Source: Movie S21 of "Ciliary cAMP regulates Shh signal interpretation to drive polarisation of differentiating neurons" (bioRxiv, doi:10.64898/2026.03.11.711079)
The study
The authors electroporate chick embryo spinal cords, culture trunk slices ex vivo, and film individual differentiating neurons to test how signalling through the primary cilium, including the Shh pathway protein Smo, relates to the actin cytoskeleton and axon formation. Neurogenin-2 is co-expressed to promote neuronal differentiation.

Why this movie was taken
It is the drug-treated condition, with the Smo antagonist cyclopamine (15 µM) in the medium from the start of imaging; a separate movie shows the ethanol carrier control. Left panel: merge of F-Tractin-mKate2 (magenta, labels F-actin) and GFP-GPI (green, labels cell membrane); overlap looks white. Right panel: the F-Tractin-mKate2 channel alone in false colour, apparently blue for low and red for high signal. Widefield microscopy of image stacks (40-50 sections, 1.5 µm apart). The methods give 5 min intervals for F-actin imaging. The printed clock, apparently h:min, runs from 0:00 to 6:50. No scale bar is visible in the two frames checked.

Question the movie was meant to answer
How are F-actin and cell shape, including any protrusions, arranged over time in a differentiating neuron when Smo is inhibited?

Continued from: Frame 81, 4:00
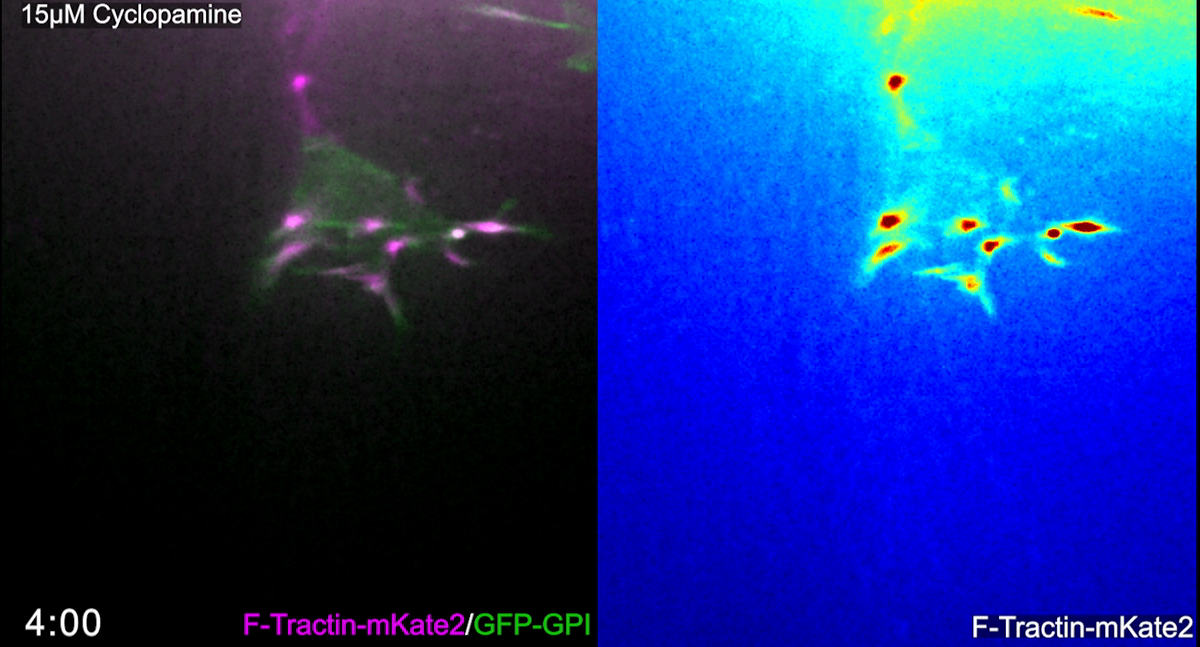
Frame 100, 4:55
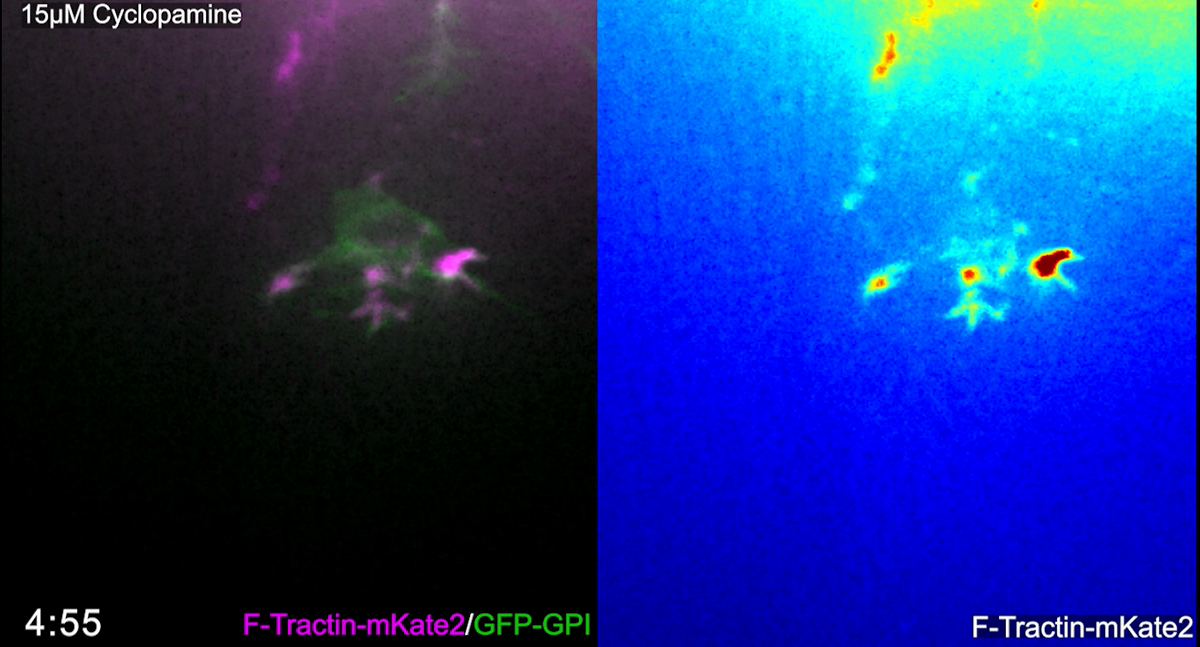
The neuron briefly stretches between two opposed processes, then withdraws the dominant one, so concentrating actin there did not secure it as an axon. By 4:15 the dominant process lengthens as its F-Tractin spreads into a thin chain, while the opposite forked pair merges into one arm. By 4:30 the two extend in nearly opposite directions from the soma, with F-Tractin lining both and forming a dense wedge at the base of the dominant one. The branched front protrusion is also long until about 4:25, then shrinks to short foci by 4:45, so the cell is only loosely bipolar.

The dominant process has largely withdrawn by 4:45. By 4:55 it is a dense, actin-rich stub with two short spikes, resembling earlier collapses, and a faint membrane thread leaves the lower spike at a new angle. Actomyosin retraction or failed adhesion could explain the withdrawal; local reassembly then probably refills the stub. The opposite arm behaves differently: its tip stays almost in place while its F-Tractin gathers into a distal focus, joined to the soma by fainter membrane. Loss of F-Tractin from a shaft therefore does not always mean collapse.

The soma rounds at its rear and separates from the F-Tractin strand, which now ends in a small bulb beside it. That could be a detached trailing process, but a neighbour's process is equally possible, weakening my tension reading. Repeated extension without stabilisation fits Smo inhibition but does not prove it.

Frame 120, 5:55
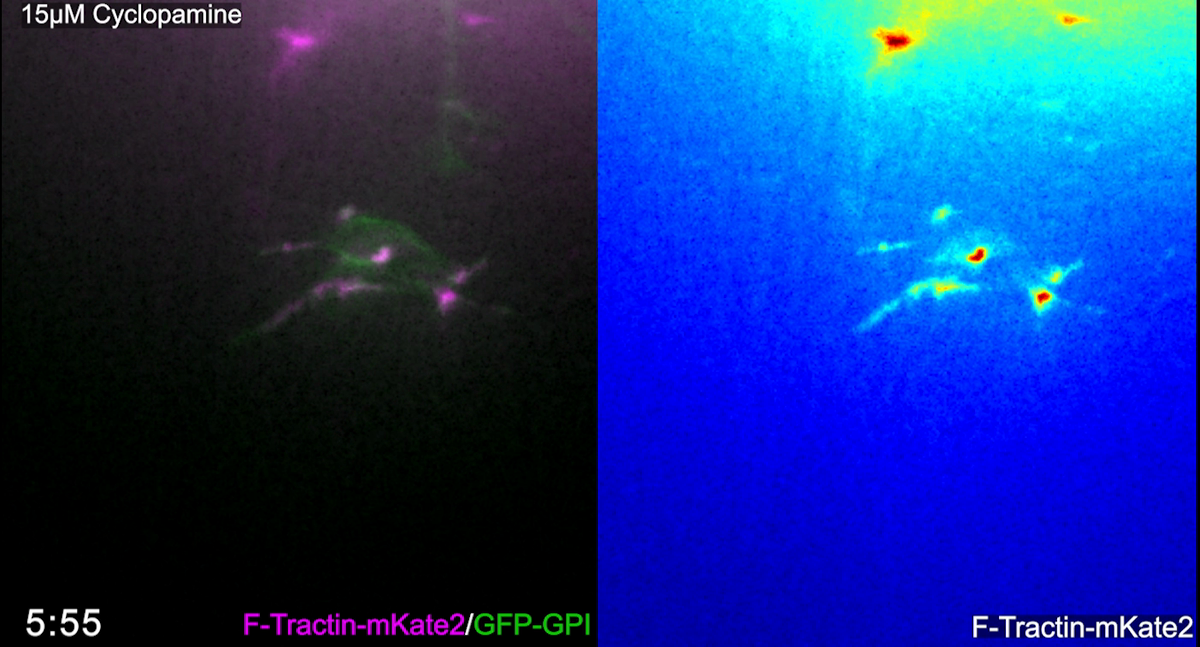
The neuron keeps several protrusions at once, with one arm persisting while actin cycles through the opposite flank. By 5:05 the dense stub disperses and F-Tractin lines a thin process along the membrane thread first seen at 4:55. This process leaves the stub roughly 30° away from the line of the withdrawn one, so it is more likely a sibling branch or a new process than the old one regrowing. F-Tractin then reconcentrates at its base by 5:15, and the front protrusion becomes continuous with this focus before shortening by 5:45. The thin distal process is still long at 5:45 but only a trace by 5:55. Another short, F-Tractin-rich protrusion leaves the soma beside the persistent arm from about 5:10, so the two longest processes oppose each other within a still multipolar cell.

The persistent arm is lined again by F-Tractin from about 5:15 and lengthens modestly, with membrane beyond. It has now lasted as a single arm since 4:15, the longest-lived process since the original one collapsed, but persistence does not establish an axon.

The soma flattens between the arms, suggesting opposing traction or cortical remodelling. A dense F-Tractin focus forms over the soma, although depth leaves its exact site uncertain. The rear strand fades independently of the soma, favouring a neighbour's or an already detached process.

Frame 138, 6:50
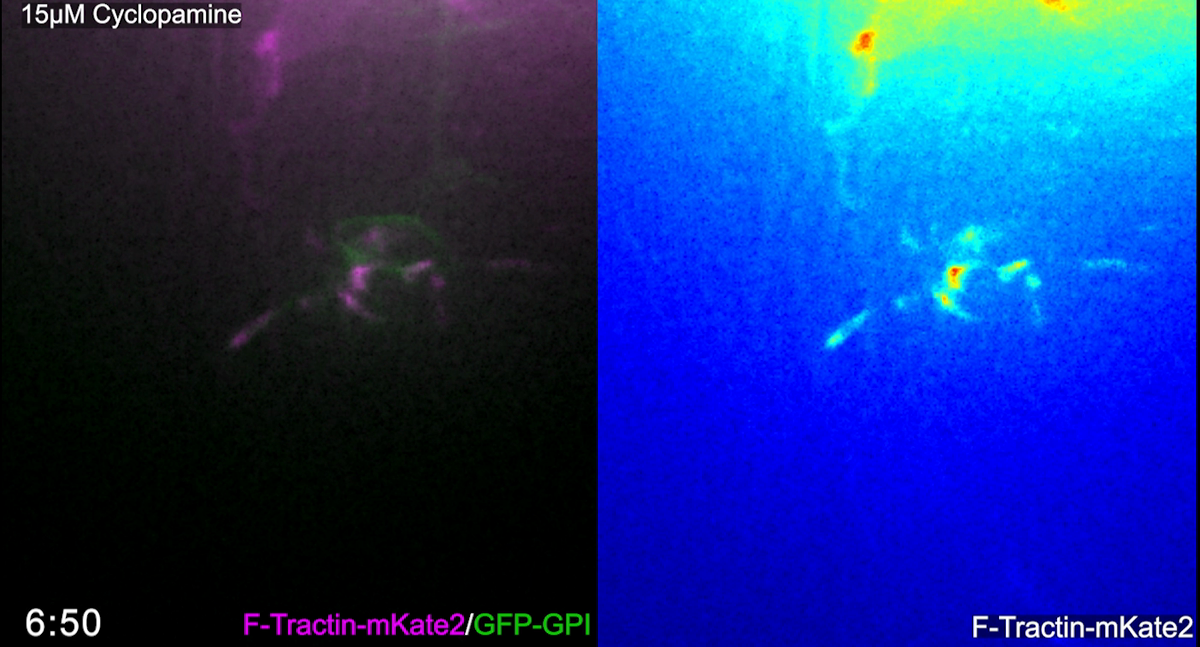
The neuron ends the movie with two opposed processes and several short ones, still cycling actin and with none clearly established as an axon. The persistent arm has now lasted just over two and a half hours, yet its tip lies only about half a soma diameter further from the soma than at 4:30. By 6:05 F-Tractin thickens at its base and becomes continuous with the focus over the soma, placing that focus probably near the arm's root. The link breaks up by 6:20, reconnects thinly by 6:30, and F-Tractin then concentrates near the tip by 6:35, leaving a sparse shaft. Outward actin transport or proximal disassembly with distal assembly could explain this. Persistence has not become rapid, sustained elongation.

On the opposite flank, the dense focus disperses, reforms by 6:20 and intensifies by 6:30. A separate F-Tractin segment then shifts outward as the focus fades, resembling another actin wave, though its membrane is too faint to confirm continuity. Short protrusions also keep remodelling beneath the soma.

Thus, under cyclopamine, actin assembly continues while its spatial focus keeps changing. In the carrier-control movie, F-Tractin instead stays mainly at one advancing growth cone. The contrast fits impaired axon stabilisation when Smo is inhibited, but one cell per condition cannot show that Smo inhibition caused it.

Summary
A newborn spinal neuron explores with actin-driven protrusions and normally stabilises one as its axon. Under cyclopamine, this neuron keeps exploring but never clearly completes that choice. At 0:00 it has a soma, one long process probably along the basal margin, and several side protrusions whose bases hold F-Tractin foci. Until about 1:30 protrusions extend and collapse within minutes, while shaft foci outlast them and launch new ones. By 2:15 a side protrusion rich in F-Tractin rivals the main process as the soma approaches the mid-shaft focus. The original process is still nearly full length at 3:00 but has almost vanished by 3:10, leaving a multipolar cell with scattered foci by 3:35. Two opposed processes dominate at 4:30; one withdraws by 4:45, while the other persists as a single arm from 4:15 to 6:50, gaining only about half a soma diameter. Shorter protrusions keep coming and going around the soma. Local actin assembly, retraction and perhaps actin waves probably drive this cycling. GFP-GPI dims about fourfold and F-Tractin also fades late, so late outlines and weak actin are less certain.

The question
This movie answers the question partly. It shows the arrangement well for one cell: F-actin is not lost, but sits in discrete foci at the soma cortex, protrusion bases and stalks, and these foci move, split and reform. The cell changes from one long process with side protrusions (0:00, 0:40), to two rivals (2:15), to multipolar (3:35, 4:00), then to two opposed processes among shorter ones (4:30, 6:50). No process shows sustained axon-like growth. In the carrier-control movie the neuron keeps one axon: F-Tractin stays mainly at the growth cone, side protrusions are fewer, and the soma-to-growth-cone distance nearly doubles in 3:40. In earlier work, 17 of 28 cyclopamine-treated neurons collapsed their axons within 4 hours, whereas carrier-treated neurons kept extending (PMC7252506). This neuron's collapse therefore fits a failure to stabilise one actin-rich site when Smo is inhibited. It cannot prove causation: there is one cell per condition, this cell already carried more side protrusions at 0:00, and drift, focus changes and photodamage could contribute.

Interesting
1. Shaft F-Tractin foci outlast their protrusions and launch new ones (0:40–1:30). Shaft foci with side protrusions also appear in the untreated and carrier-control axons, so the foci themselves are probably normal; what differs is that here the main process does not grow while they act. I am fairly confident of the reuse, not the mechanism. Co-imaging Arp2/3, formins and adhesion markers, then counting launches per focus with and without cyclopamine, would test whether Smo limits them.

2. F-Tractin patches appear to travel outward along protrusions and end in a bulb as the thin membrane beyond withdraws (0:40–1:00, 1:30–1:45; possibly again near 6:35). In cultured hippocampal neurons, growth cones retract toward arriving actin waves and merge with them without net elongation, and this retraction needs myosin II (PMC5741660). The same could happen here. I am moderately sure, since sequential local assembly could look similar at five-minute steps. Faster imaging with photoactivatable actin and a myosin reporter would distinguish these.

3. The soma's distance to the mid-shaft focus roughly halves (1:30–2:50) before the original process collapses (3:00–3:10). Soma advance may absorb the shaft and reset polarity. My confidence is low to moderate because depth is uncertain. Three-dimensional tracking with centrosome and microtubule markers, plus myosin inhibition, in carrier and cyclopamine slices would test this and whether it depends on Smo.

